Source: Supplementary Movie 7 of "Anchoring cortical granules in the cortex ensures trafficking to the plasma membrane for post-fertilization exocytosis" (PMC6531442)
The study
Cortical granules are small secretory vesicles, about 200 nm across, that carry ovastacin, an enzyme released from the egg after fertilization. The authors image them in live and fixed eggs from transgenic mice and test what the maternal protein MATER and the motor protein myosin IIA do in their behaviour.

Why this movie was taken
It follows granule signal in whole living eggs over a long period. The ovulated eggs come from Mater heterozygous females, the comparison genotype for Mater null eggs, which are filmed in a separate movie. All express ovastacin-mCherry (red), which marks cortical granules. Eggs were activated without sperm, using strontium chloride, to trigger exocytosis. Live confocal z-stacks were taken at 10-min intervals; a clock in minutes is printed at lower left, running from 0 to 80 min in the usable frames. There is a single panel with only the red channel; more than one egg may be in view. Scale bar 20 µm.

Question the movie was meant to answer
After stimulation, does the ovastacin-mCherry signal change in amount or position within the egg, and if so when and where?

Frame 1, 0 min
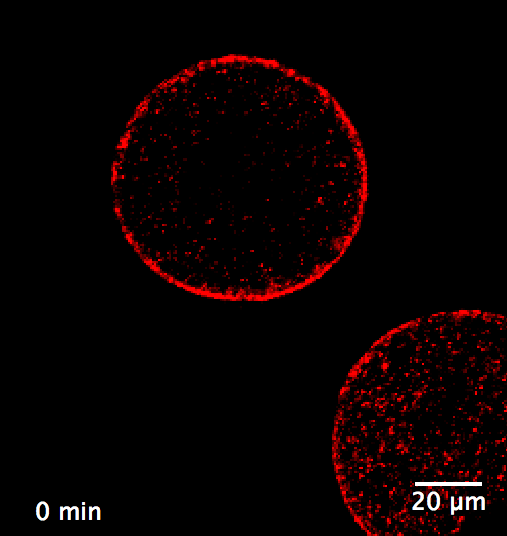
These are ovulated mouse eggs, about 75 µm across, holding a store of cortical granules ready for a single use. Before ovulation, granules made in the growing oocyte move to the cortex, the actin-rich layer under the plasma membrane, and wait there. Normally the sperm triggers repeated calcium rises that make the granules fuse with the membrane. The released ovastacin then cleaves ZP2 in the surrounding zona pellucida, so that further sperm cannot bind. Here strontium substitutes for the sperm by driving calcium oscillations, and ovastacin-mCherry reports where the enzyme is stored and whether it leaves. These heterozygous eggs still have one working copy of Mater, whose protein belongs to a complex beneath the egg cortex, so they set the reference for eggs lacking it.

At 0 min the store looks largely unspent: in the fully visible egg, ovastacin forms a nearly continuous, slightly uneven rim at the cortex, with sparse puncta inside and very few at the centre. Each spot could be one granule or a cluster, as granules are near the resolution limit. The neighbouring egg has a rim but many more internal puncta, from either real variation or a different optical level. If exocytosis follows, the rim should dim while the interior changes less.

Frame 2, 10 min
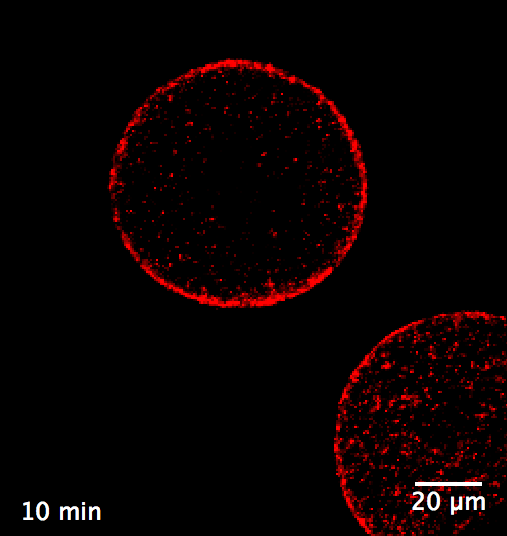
The eggs have not visibly spent their granule store after ten minutes. In the fully visible egg, ovastacin still forms a nearly continuous cortical rim about as bright as before, with no lasting gap and no signal building up outside the egg. Small releases could still be hidden, because the rim is dense and its brightest parts may be saturated.

This fits a lag between stimulus and measurable loss. Strontium must first enter through membrane channels and sensitise the IP3 receptors of the endoplasmic reticulum. In other work on mouse eggs, granules then fuse over successive calcium rises rather than all at once. Calcium is not imaged here, so whether oscillations have begun is unknown.

The internal puncta stay similarly sparse in this egg and abundant in its neighbour, but individual spots cannot be matched between frames. They have probably moved within the cytoplasm or out of the optical plane, and the frames show no net flow toward the cortex.

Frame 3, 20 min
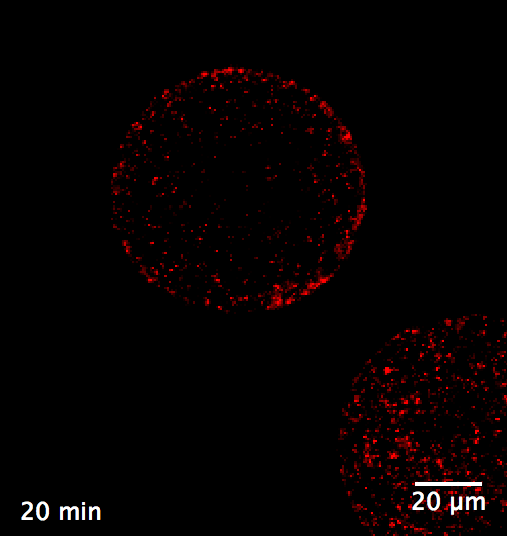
Both eggs have now released much of their cortical store, most likely by exocytosis. Over these ten minutes the nearly continuous ovastacin rim of the fully visible egg broke into separate spots and patches around the whole circumference, and its neighbour lost its thin rim too. Internal puncta remain about as numerous and bright, and the egg's outline is almost the same size, so bleaching or a focus shift is unlikely to explain such a selective loss. The granules have not obviously retreated inward either, as the interior gained no matching signal.

Probably, calcium rises drove SNARE-mediated fusion of granules docked at the membrane, while deeper ones were out of reach. Released ovastacin would disperse and dilute, consistent with no visible halo outside. Loss is uneven: larger patches persist along one side, perhaps granules not yet fused or secreted material still clinging to the surface. Ten-minute sampling cannot separate one burst from several.

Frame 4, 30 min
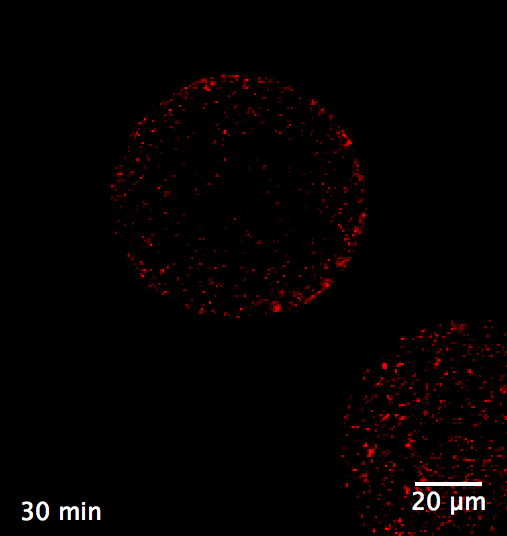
The eggs have passed from a selective loss at the cortex to a slower, general fading. In the fully visible egg the cortical ovastacin falls by a further 30% or so, but the interior falls by about a quarter over the same ten minutes, and so do the neighbour's abundant puncta. A continuing tail of exocytosis should have spared the deeper granules, so bleaching or a small change in optical level could explain most of this drop. Some late fusion may still be hidden within it, since most granules able to fuse readily had probably done so by 20 min.

Several of the larger patches remain at about the same places along the same side of the egg, after allowing for a drift of the whole egg, though they are dimmer. Whatever holds this ovastacin is therefore fairly stationary at or just beneath the surface: unfused granules held in the cortical actin, or secreted protein that has not dispersed. This resolution cannot tell which, but the strongest patch lies where the rim was already brightest before release, which suits leftover granules in a well-stocked stretch.

Internal puncta show no net move toward the cortex, and nothing visibly refills the rim.

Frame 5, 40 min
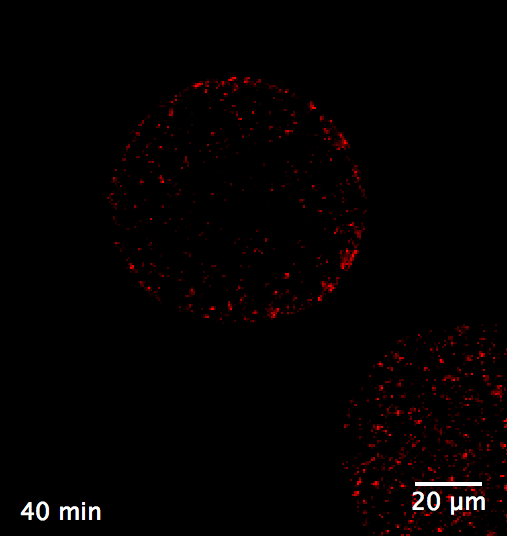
The eggs fade further without any loss that is particular to the cortex, so the fast phase of release still looks confined to 10 to 20 min. In the fully visible egg the ovastacin rim has thinned slightly into more separated spots, by about a sixth, but puncta deeper inside have become fewer and fainter to the same degree. Exocytosis should spare granules away from the membrane, so this shared decline points at least partly to bleaching or a slight change in optical level, with any continuing fusion adding little.

The larger patches along one side persist at roughly the same cortical positions, though their shapes have changed and the short continuous stretch between two of them has broken up. Having outlasted the main loss by about 20 minutes, this ovastacin probably sits in granules that failed to fuse or in secreted material held at the surface.

The neighbour still has many internal puncta, but they dim by nearly a fifth in step with the other egg. It regains no rim, so neither egg shows its deeper pool restocking the cortex.

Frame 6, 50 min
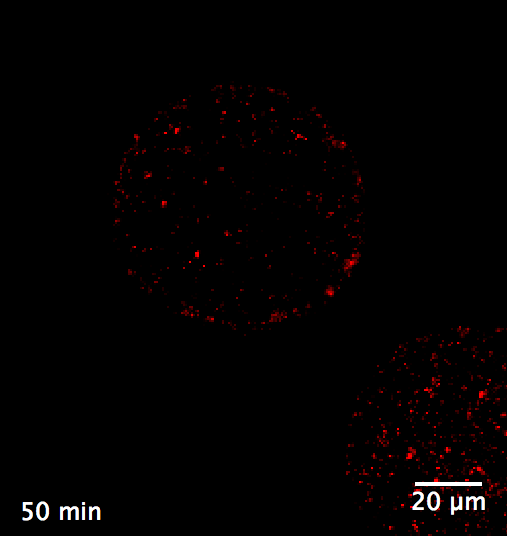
The fully visible egg loses cortical ovastacin more selectively than at any time since the main release. Its rim falls by about a third in these ten minutes, most clearly along the part opposite the lower patches, where the brighter spots of ten minutes ago are gone, while the total signal inside hardly changes. Bleaching alone should have dimmed both, so a late bout of granule fusion is possible. The outline is also slightly narrower, however, so a shift of optical level away from the egg's widest section could have weakened the rim, and the neighbour's arc is too faint to settle it.

The two patches on the lower right are about as bright as before and stay at nearly the same cortical sites, while the one nearest the egg's bottom has dimmed. Patches therefore do not all decline together, as stragglers fusing one by one or secreted material dispersing unevenly would allow.

Inside, many small puncta have faded, and a few brighter and larger ones in both eggs make up the total. They could be granules that have clustered, membrane and ovastacin retrieved by endocytosis after fusion, or spots that drifted into focus. One frame cannot separate these, and the cortex is not being refilled.

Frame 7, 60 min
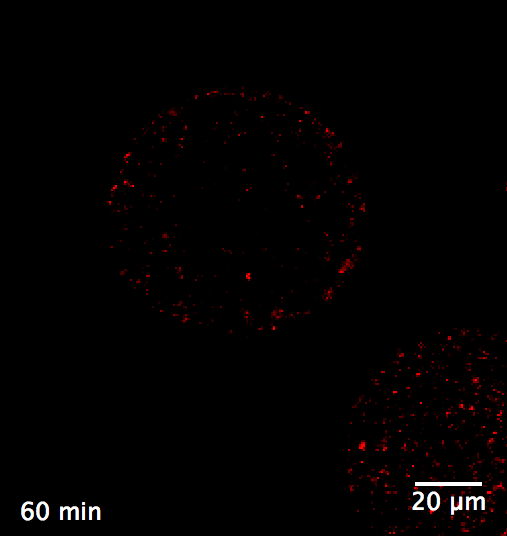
The eggs now lose more signal from inside than from the cortex. In the fully visible egg the internal ovastacin falls by about half, and the neighbour's internal pool by about a third, while the cortical rim loses about a fifth and its upper spots form a clearer line. Exocytosis acts at the membrane, so this reversed pattern fits bleaching of small granules below the visible limit or a change in optical level better than a new wave of release. Deeper granules could also have moved out to the cortex and fused there, but no outward flow is seen and the rim does not gain.

The lower-right patches still hold nearly the same cortical sites about 40 minutes after the main loss, so this ovastacin appears anchored, but both are now clearly dimmer. The internal bright puncta behave differently: those of ten minutes ago are not where they were, and one stands out in a new place in each egg. They are therefore probably mobile in the cytoplasm or passing through focus, which gives no support to a steady build-up of clustered or retrieved ovastacin.

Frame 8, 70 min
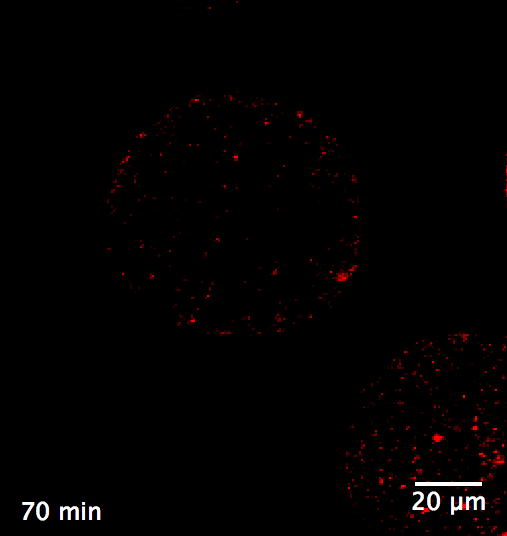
The cortex of the fully visible egg is now nearly steady, with no second wave of release and no refilling. Its ovastacin rim, still a broken line of spots clearest along the upper left, loses only a few per cent, while the interior dims by about a sixth. The neighbour keeps many internal puncta, though fewer than an hour ago.

The residual patches rearrange. Of the two on the lower right of the fully visible egg, only one now stands out, a few micrometres from the upper one's earlier site, and it is brighter than either was at 60 min; the patch nearest the egg's bottom has dimmed. Simple loss by late fusion or dispersal cannot account for the brightening. Sliding and merging of the two patches, or slight egg rotation bringing a different part into the section, fits better.

Each egg again shows a bright internal punctum in a new place while the previous one is gone. The neighbour's is larger, with another bright cluster nearby, so granule clustering or endocytic retrieval stays possible, but turnover between frames favours movement through the optical plane.

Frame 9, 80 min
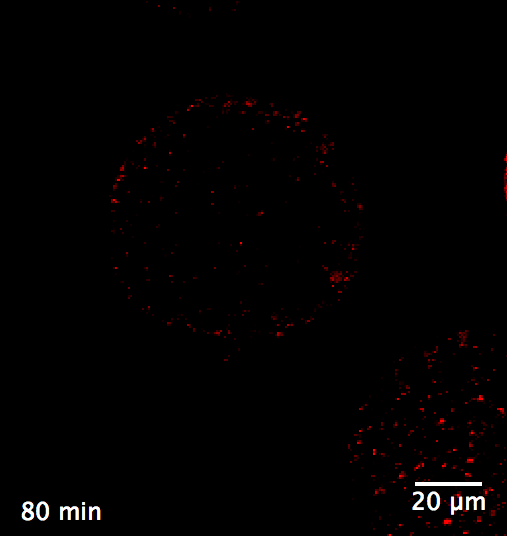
The fully visible egg ends the movie with its cortical store largely spent and not restocked. Its ovastacin remains as a steady broken line of cortical spots at about a tenth of the starting signal, while the interior has dimmed by almost half again. Cortex and interior have thus both lost about nine tenths since the start, though only the cortex lost most of it in one step. Bleaching or a shift in optical level could have emptied the interior, and so could granules moving out and fusing as fast as they arrived; the frames do not decide.

The residual patch at the lower right keeps its site but is dimmer and more diffuse, which fits slow dispersal of secreted protein, gradual loss of unfused granules or a change of focus. The neighbour also keeps a faint patch at its upper edge. Its earlier large internal punctum and nearby cluster are gone and a bright spot lies elsewhere, so lasting granule clustering looks less likely.

A few faint spots now lie about 4 to 7 µm beyond the fully visible egg's lower edge, where only one barely visible spot lay ten minutes earlier. They could be secreted ovastacin in the perivitelline space or granules in a polar body. Overall, the main loss was cortical, between 10 and 20 min, and most consistent with exocytosis.

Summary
Ovulated mouse eggs keep cortical granules beneath the plasma membrane for one calcium-triggered release of ovastacin, which in other work cleaves ZP2 and blocks further sperm binding (PMC5293279). Here strontium stands in for the sperm. At 0 and 10 min, ovastacin-mCherry formed a nearly continuous cortical rim in the fully visible egg, with sparse puncta inside; its neighbour had a thinner rim and many more internal puncta. Between 10 and 20 min cortical signal fell by about 60 to 70% in both eggs while the interior fell by little more than a tenth, most consistent with fusion of membrane-docked granules. From 20 to 40 min, cortex and interior faded equally, so bleaching or a shift in optical level probably dominated. From 40 to 50 min the fully visible egg's rim alone lost about another third, perhaps a late release, perhaps a change of section. From 60 to 80 min its cortex stayed a nearly steady broken line of spots while the interior went on emptying, and the cortex was never visibly restocked.

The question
Yes: ovastacin-mCherry falls in amount, first and mainly at the cortex, between the 10 and 20 min frames. The rim breaks up around the whole visible circumference in one egg and along the visible arc of its neighbour. At 20 min this leaves relatively more signal inside, but by 80 min cortex and interior of the fully visible egg have both fallen to about a tenth of their starting values. No inward or outward migration is evident. The timing agrees with other work on strontium-treated ovulated eggs, where release began at about 16 min (PMC6310882), although the exact moment of strontium addition is not shown here. The movie answers timing and place clearly to within ten minutes, but mechanism only partly. Released protein is not seen leaving, later fading is mixed with bleaching or focus, and there is no unstimulated control. Only two eggs can be followed. In the separate Mater null movie, taken at the same interval, ovastacin is scattered through the whole egg, no such abrupt cortical loss occurs, and the signal inside the central egg declines by only about a quarter by 80 min. Its display settings appear to differ, so it is not a strict bleaching control.

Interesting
First, cortical patches along one side outlast the main loss, and one is still visible at 80 min. They centre about 1 to 2 µm inside the egg's edge, and the strongest early one lies where the rim was already brightest before release, which favours unfused granules over secreted ovastacin clinging to the surface without proving it. Persistence is fairly certain, identity is not. In other work strontium-treated eggs show both leftover granules and surface dots of secreted material (PMC6310882); antibody staining without permeabilisation, or a pH-sensitive ovastacin tag, would separate them here.

Second, internal puncta disappear later than the rim does. The neighbour's fall to about a third by 80 min and those of the fully visible egg to about a seventh, without any visible gain at the cortex. Bleaching below the visible limit, a drifting optical level, or granules moving out and fusing as they arrive could each do this. Confidence in the loss of signal is high and in its cause low; whole-volume counts, with an unstimulated egg imaged alike, would test it.

Third, faint spots lie about 4 to 7 µm beyond the fully visible egg's lower edge at 80 min, near a gap in its cortical spots. One is barely visible there at 70 min, and similar spots remain at that site in the file's later 90 and 100 min frames, so they are not a single-frame flicker. They could be secreted ovastacin in the perivitelline space or granules in a polar body. Confidence in their identity is low; membrane and DNA dyes would tell.

